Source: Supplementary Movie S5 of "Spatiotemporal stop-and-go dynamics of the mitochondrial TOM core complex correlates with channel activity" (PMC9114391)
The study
The authors put mitochondrial protein import pores from the fungus Neurospora crassa into an artificial lipid bilayer formed between a water droplet and a thin agarose gel. Without electrodes or labels on the protein, they follow the position of single molecules and the calcium passing through them. The full TOM core complex has two Tom40 pores plus Tom22 and small subunits.

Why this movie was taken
It is a control showing Tom40, the pore-forming subunit, isolated from the complex. There are no cells. Calcium crosses the membrane through a pore and lights up the dye Fluo-8, so each bright spot marks a conducting pore and its brightness reports calcium flux. Imaging is TIRF with 488 nm light, recorded at 47.5 frames per second. Left: fluorescence (grey), with green squares around tracked spots. Right: the tracked positions, drawn in green as accumulating paths. The printed clock runs from 00:00 s to 17:41 s, read here as seconds and hundredths. Scale bar 5 µm.

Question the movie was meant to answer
How do the position and brightness of single Tom40 spots behave over time, and are the two related?

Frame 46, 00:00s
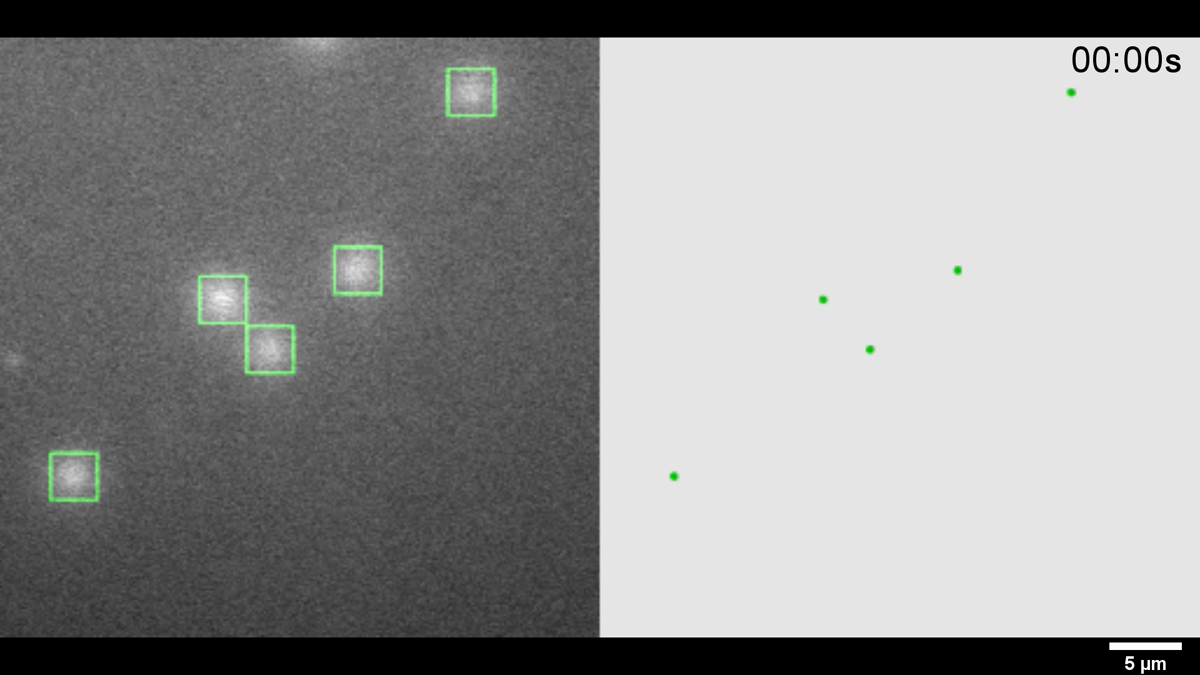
Tom40 is a β-barrel protein that forms the channel through which mitochondria import most of their proteins across the outer membrane. Here it sits in a lipid bilayer without Tom22 or the small Tom subunits, so whatever it does comes from the barrel, the lipid and the nearby agarose. Calcium runs down its gradient through the open barrel and binds Fluo-8 on the other side, in such droplet bilayers usually the droplet side. The protein itself is unlabelled and reports only while it conducts.

At the start, five tracked pores are conducting, and untracked signals at the field's edges probably mark others. Each spot is a soft glow roughly 3 µm across, far wider than a barrel of a few nanometres, because calcium-bound dye diffuses away from the pore mouth. The peak therefore locates the pore. The five glow at broadly similar levels, one of the close central pair somewhat brighter, which suggests comparable flux, though illumination is uneven and brightness alone cannot prove one barrel per spot.

One frame cannot show mobility or gating. The test is whether a lone barrel drifts freely or gets held, and whether its flux changes when its motion does. In the full complex, Tom22 could offer a handle for anchoring that is missing here.

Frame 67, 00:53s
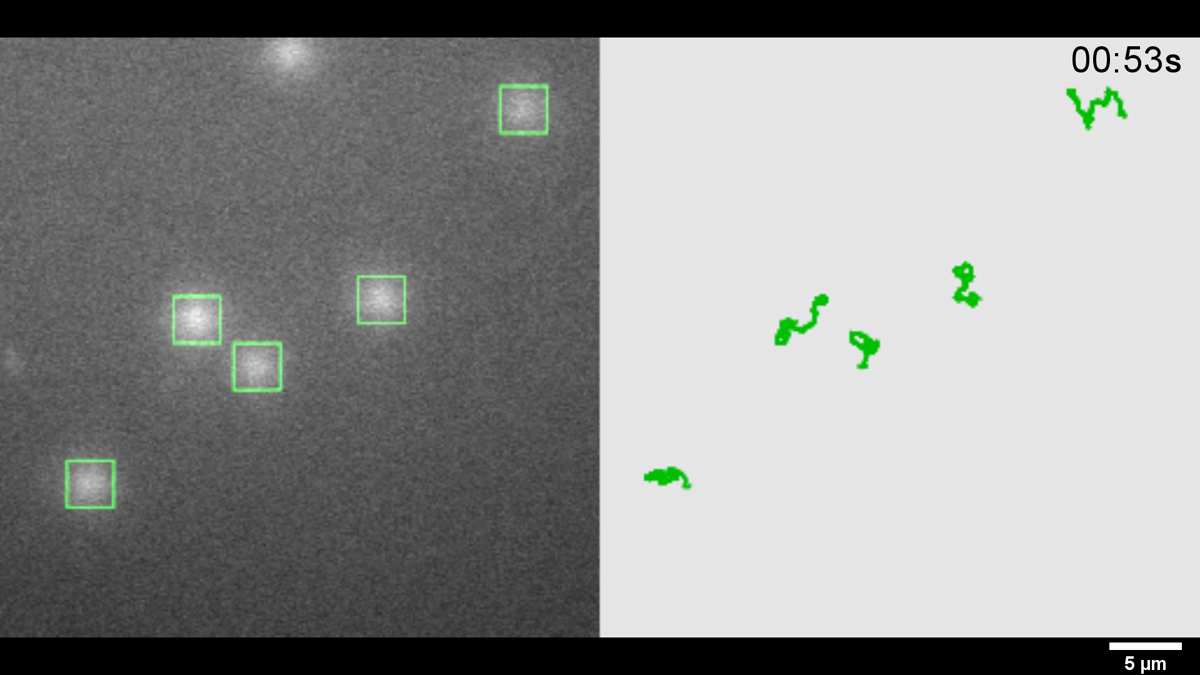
The Tom40 barrels are diffusing sideways in the fluid bilayer while staying open. In about 0.9 s, since the clock's last two digits roll over at 60, the five tracked pores end 1.2 to 3.8 µm from where they began, by crooked paths that double back and point in different directions. Thermal motion explains this better than one common flow, though a small shared drift is possible. Five endpoints give only a rough diffusion coefficient, just under 2 µm²/s, consistent with a small protein slowed mainly by lipid.

The central pair approaches, separates and partly closes again without merging, so nothing suggests they bind. The brighter of the two stays brighter, and no tracked spot drops to a clearly lower level. Calcium flux therefore looks steady while the barrels move, with no sign yet of a link between motion and gating. None of the five stays pinned.

A faint untracked signal at one edge hardly moves; whether it is a held pore is unclear.

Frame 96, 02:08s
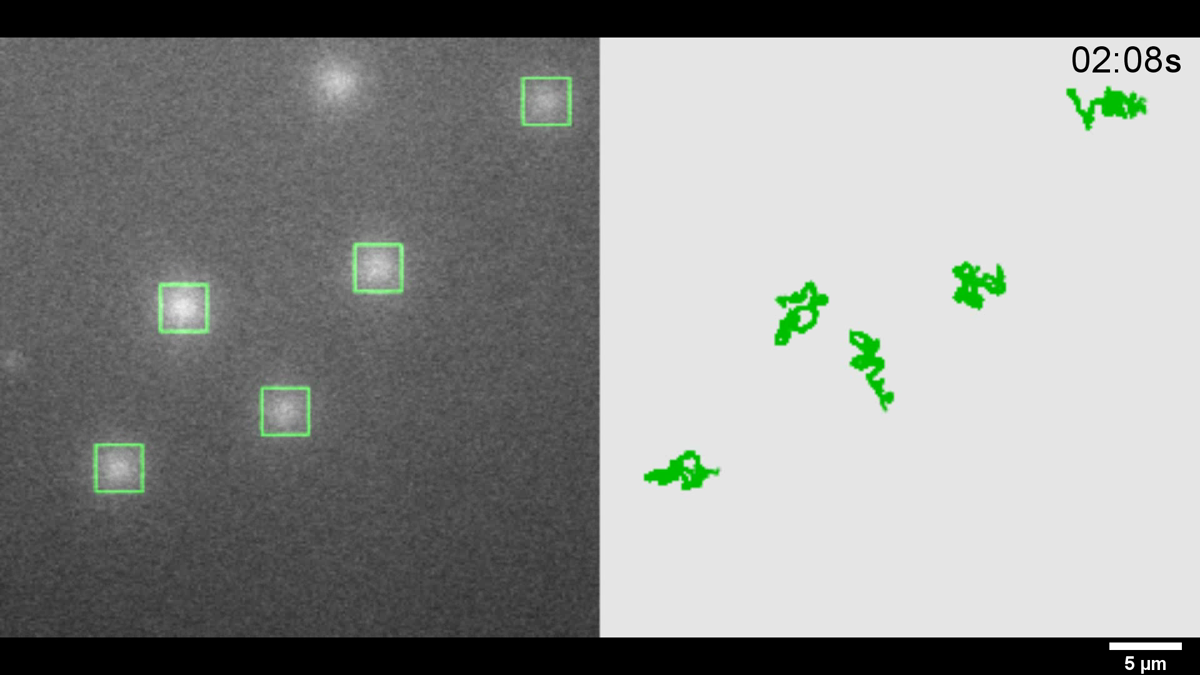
The Tom40 barrels keep diffusing while they conduct, with no stop or closure in any of the five tracked pores. Net shifts run from about 1.2 to 3.7 µm in differing directions, which weakens the idea of a shared drift. The unboxed bright spot also travels about 4 µm, so it behaves like another mobile pore, whereas the faint edge signal still hardly moves.

The central pair moves from about 5 to 10 µm apart, yet the brighter member stays brighter. Its extra signal is therefore not just overlap with its neighbour's calcium-dye plume. It could come from a wider open state, two barrels moving together or uneven illumination. Brightness shows no clear step as pores wander, so flux still looks independent of motion. Over 1.25 s, the shifts give roughly 1 µm²/s.

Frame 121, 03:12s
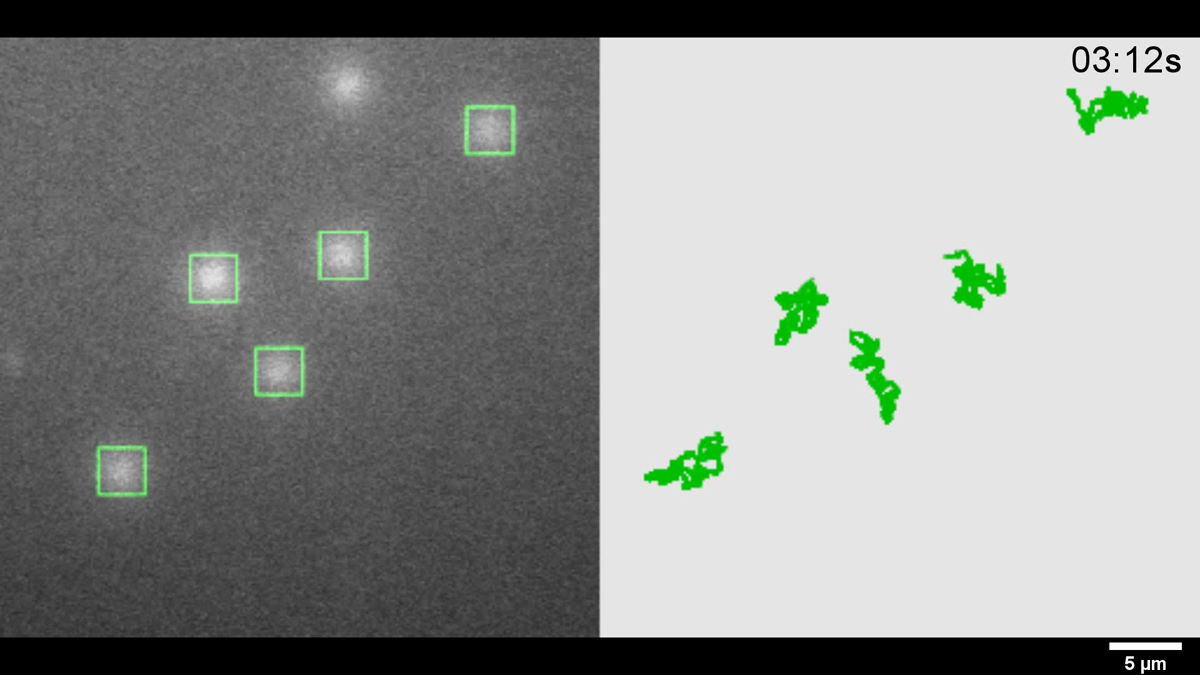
The Tom40 barrels are still wandering through the lipid without being held or closing. The lower-left pore shows why net shift alone is misleading: it ends only about 0.3 µm from its start, yet it travels roughly 2 µm away and returns. That is a chance return in a random walk, not anchoring. The other four tracked pores shift about 2.6 to 4.4 µm. The largest move takes the upper-right pore back over ground it covered earlier, as free two-dimensional diffusion allows. Over about 1.1 s, the five shifts give roughly 2 µm²/s, in line with the earlier rough estimates.

The three central pores draw closer, to about 8–9 µm apart, but stay separate, so this is no evidence of binding. Their brightness shows no lasting step, and the brightest keeps its rank. Calcium flux therefore looks the same in pores that travel far and in the one that doubles back, so motion and flux still appear unlinked. The faint edge signal remains nearly fixed, its identity unresolved.

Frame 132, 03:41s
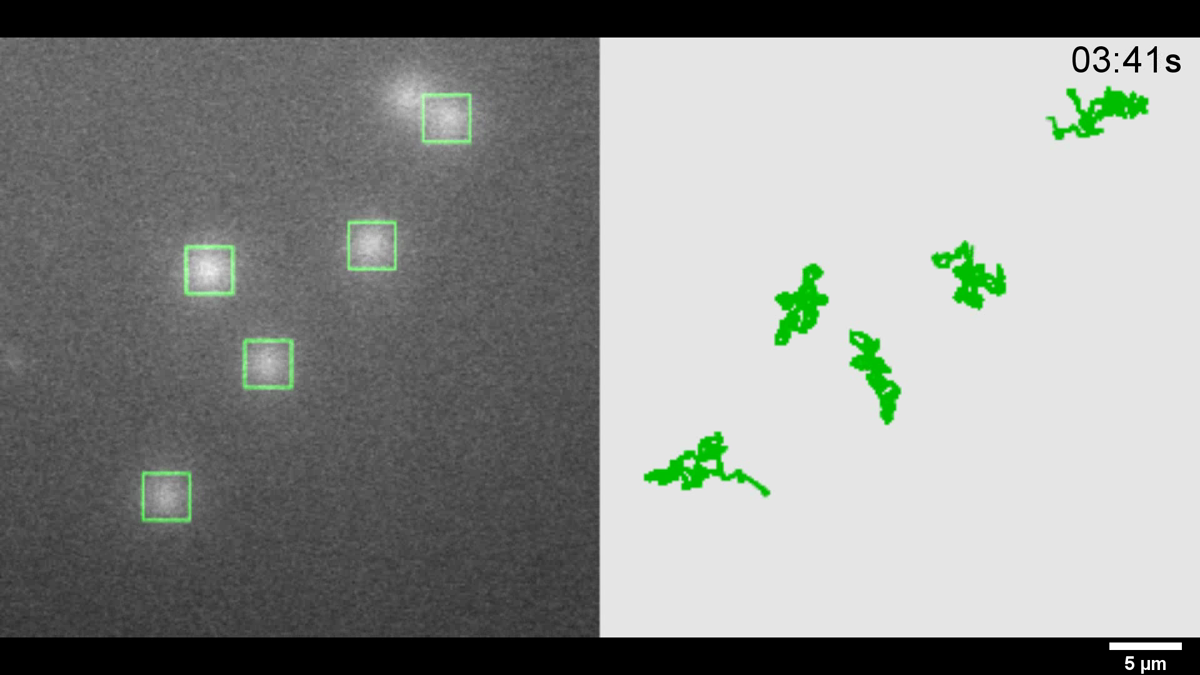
The Tom40 barrels remain open and mobile, and two that began about 10 µm apart have wandered to within about 3 µm. The upper-right tracked pore moves about 3 µm toward the unboxed one, which comes roughly 4 µm the other way. Their calcium-dye plumes now overlap, so any rise in signal there need not mean more flux. The two peaks stay distinct, so this is a chance encounter so far, with no sign of binding.

The lower-left pore takes a 3.5 µm excursion with one brief backstep, while the brightest pore shifts only about 0.6 µm and a central one about 1 µm. The two slow pores hold their signal. The lower-left one dims by about a tenth, smoothly along its path and without a step, as uneven illumination would produce, although a slow fall in flux cannot be excluded. Over about 0.5 s, the five shifts give roughly 3 µm²/s, a scatter expected of random walks this short.

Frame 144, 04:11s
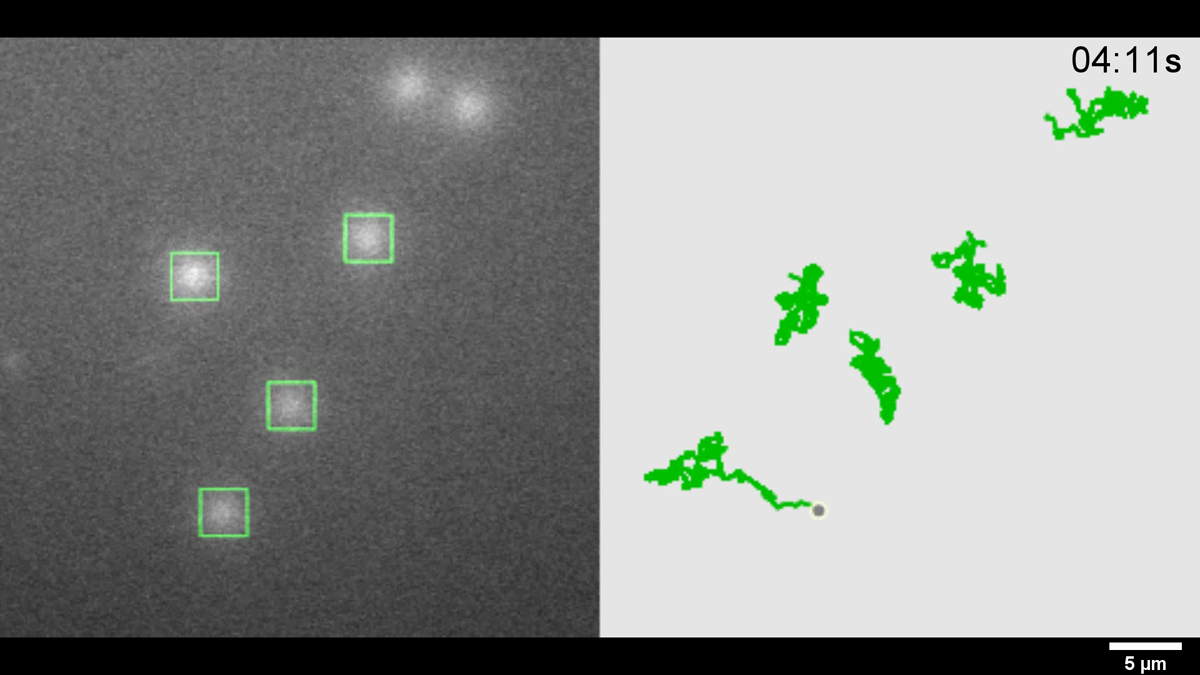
The two upper-right Tom40 barrels brush past each other without joining, and both keep conducting. Their peaks close to just under 3 µm, overlapping their calcium-dye plumes, then separate to about 4.5 µm with both still bright. The loss of tracking on one of them therefore probably reflects the software failing with overlapping plumes, not pore closure. This passing encounter weakens any idea that lone barrels bind stably.

The lower-left pore shifts about 4 µm, mostly late in the interval, continuing its earlier excursion. A local push is possible, but its lower central neighbour, which travels about 3.4 µm, heads a different way at that moment, so chance steps remain likelier. The other two central pores shift only 0.6–1.1 µm. None shows a sudden drop in calcium signal; the lower central and lower-left pores both fade gently, by about a tenth or less, as they enter a dimmer background.

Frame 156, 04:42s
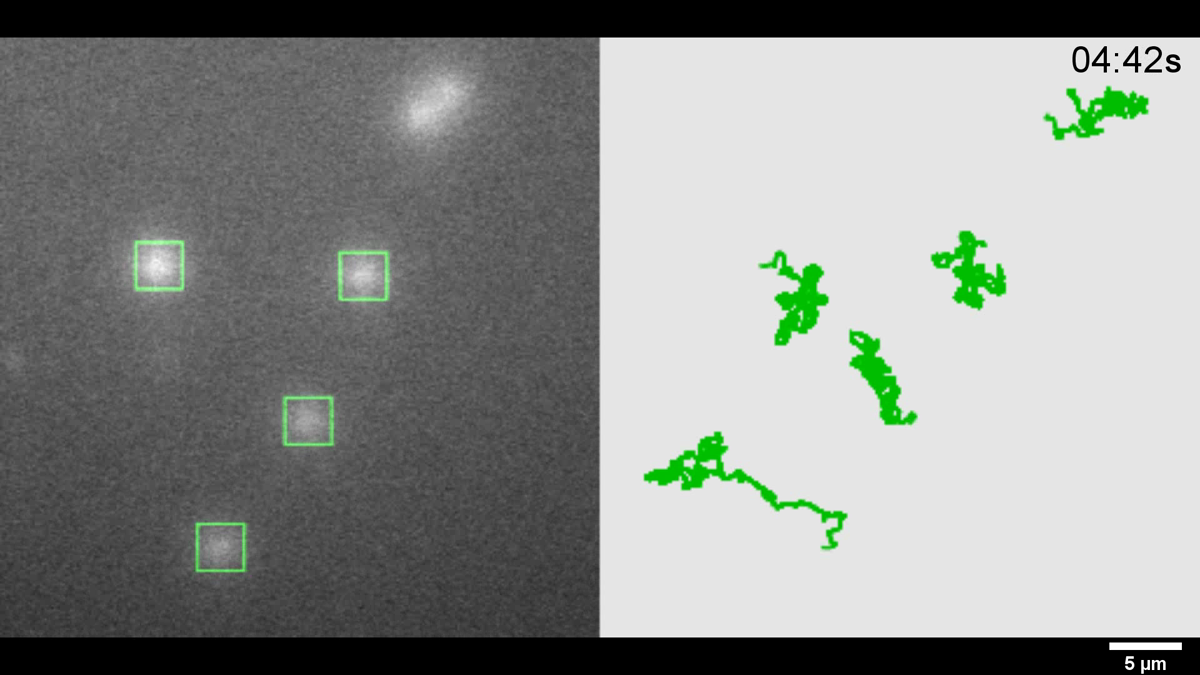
The two upper-right Tom40 barrels meet again, and this time their calcium-dye plumes fuse into one compact bright glow. By the end the glow has stretched along an axis nearly perpendicular to the line that first separated the barrels, as expected if both are still conducting and have moved around each other. Repeat encounters are common in two-dimensional diffusion, but a brief attraction lasting some tenths of a second cannot be excluded. The summed light gives no sign that either pore closed, and neither has regained its tracking box.

The brightest pore, nearly stationary earlier, now travels about 2.6 µm without losing its calcium signal or rank, a useful within-molecule sign that flux does not depend on mobility. The right central pore shifts about 2.7 µm back over its own earlier ground, and the lower central one about 1.6 µm. The lower-left pore turns sharply and doubles back, which weakens the idea of a sustained push. The faint edge signal stays nearly fixed.

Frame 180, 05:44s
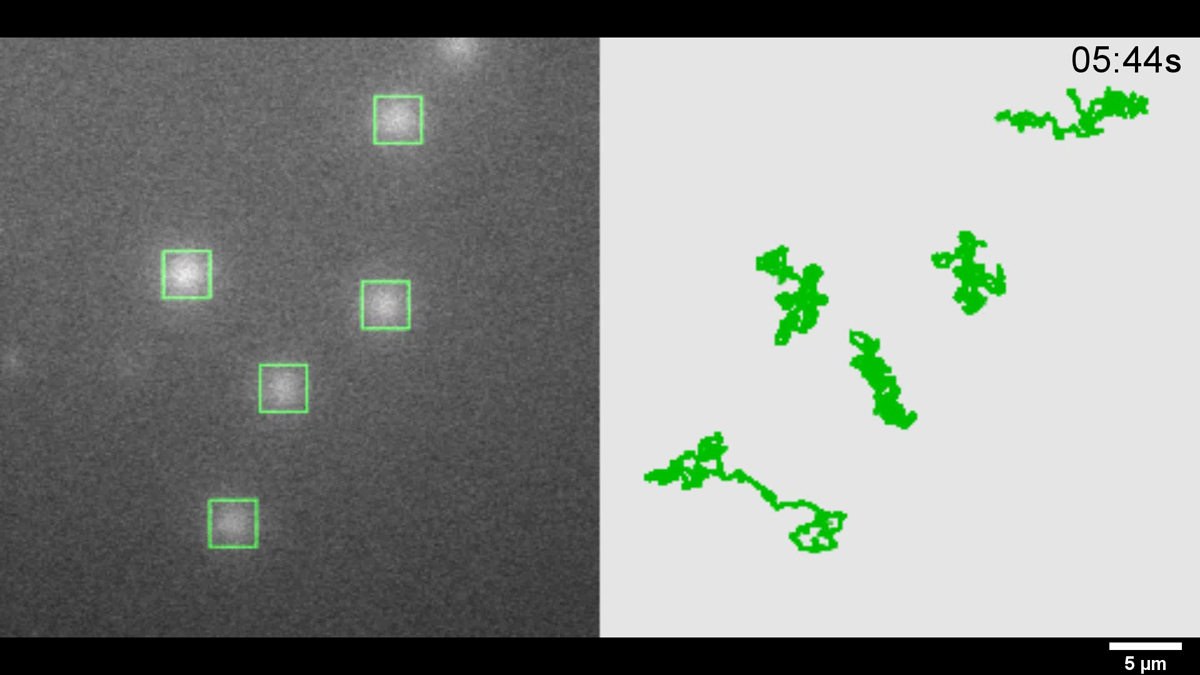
The two upper-right Tom40 barrels come apart again, so their meeting was transient. Within the first sixth of the interval the fused glow resolves into two bright peaks about 5 µm apart, and they end about 6.6 µm apart. Both conducted before and after, as expected of two open barrels whose dye plumes had overlapped, with no stable pairing. One has its box back, supporting a software cause for the lost tracking, though the regained path could belong to either barrel.

The other four pores shift about 1.9 to 2.9 µm in differing directions, and the lower-left one loops back near its own path, further against a sustained push. None drops abruptly in signal. The lower central pore regains some brightness on returning to a better-lit area, so its earlier fading was probably uneven illumination rather than gating. Flux still shows no link to motion.

A very faint glow below the brightest pore seems to wander; a weakly conducting pore is one guess.

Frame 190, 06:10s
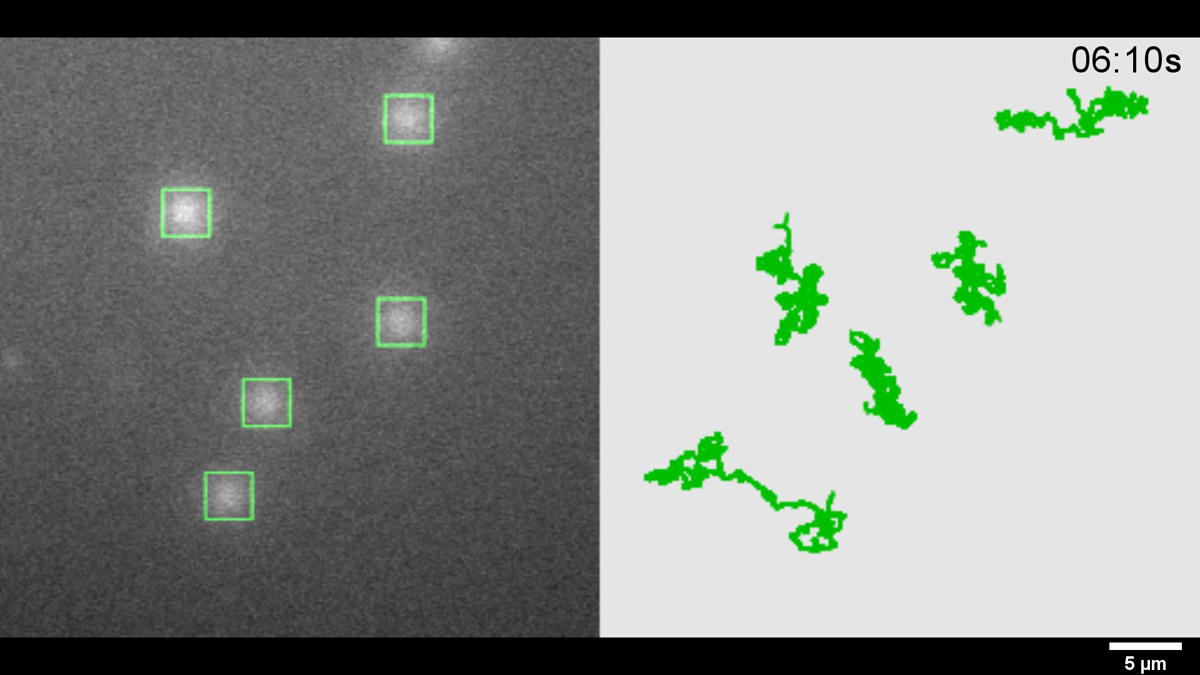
The brightest Tom40 pore makes the interval's longest move, about 4.2 µm into membrane it had not visited, while its calcium signal stays high. This same pore shifted only about 0.6 µm over an earlier, similarly short interval with no step in signal, so slow and fast stretches in one molecule again look equally conducting. Its run is mostly one-way but swings sideways and briefly stalls, so a lucky series of random steps is likelier than a push. A common flow is also unlikely, because the lower-left pore reverses and ends about 2 µm in the same direction, whereas the two other central pores drift 1.5–1.7 µm roughly the opposite way.

The two upper-right barrels close only from about 6.6 to 5.5 µm, too little to suggest attraction. The lower-left and lower central pores narrow from about 10 to 7 µm and stay separate. No tracked pore closes. The faint edge signal still hardly moves.

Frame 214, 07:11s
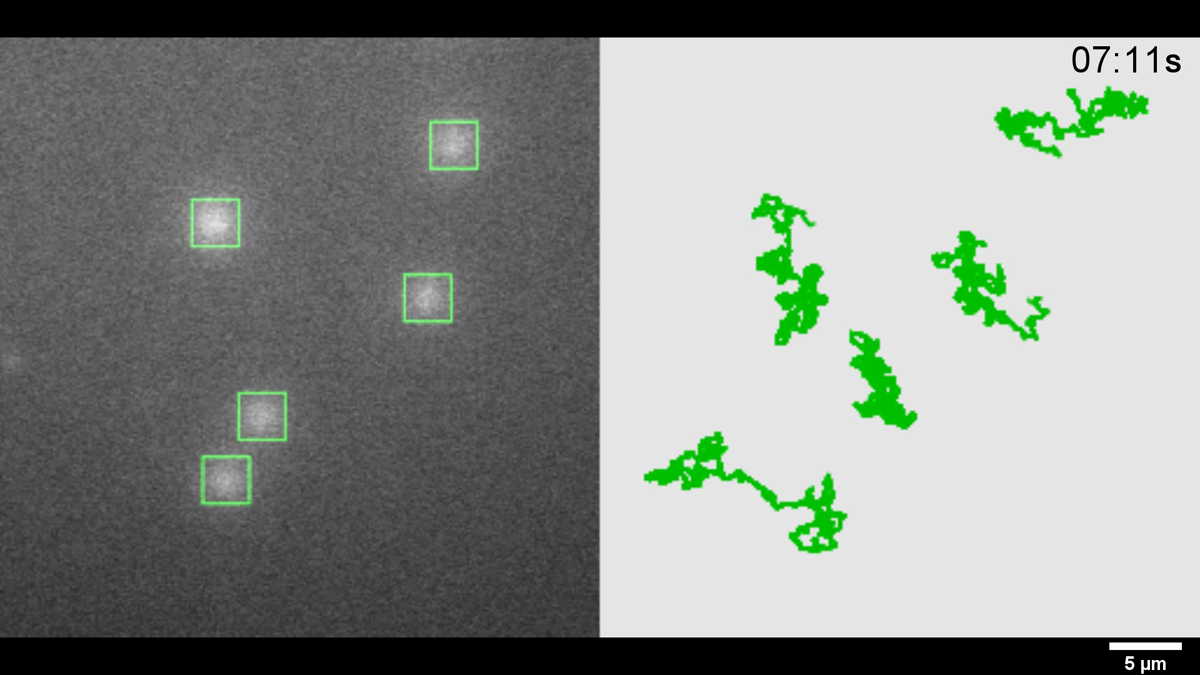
The right central Tom40 pore gives the movie's first brief dip in calcium flux. Near 06:33, as it turns back from a quick run of nearly 3 µm, its signal falls by about a third in a single frame and is back in the next, while the other pores hold steady. The barrel keeps moving throughout, so this flicker, perhaps a partial closure under 0.1 s long, is not tied to stopping. A slower fading during the run probably reflects dimmer illumination there.

The upper-right pair separates for good as far as this field can show: the untracked barrel's glow slides to the field edge, is cut off there and vanishes. It most likely diffused out while still conducting. Its tracked partner ends about 3.6 µm away, so the encounters left no lasting bond.

The brightest pore creeps about 2 µm one way, then covers nearly 4 µm in the last third, with its signal sliding down about a tenth but no step. The lower-left and lower central pores narrow from 7 to about 5 µm, both open. The very faint wandering glow is clearly mobile, shifting about 3 µm, so a weakly conducting pore is now likelier. Over about 1 s the five shifts give roughly 1–2 µm²/s.

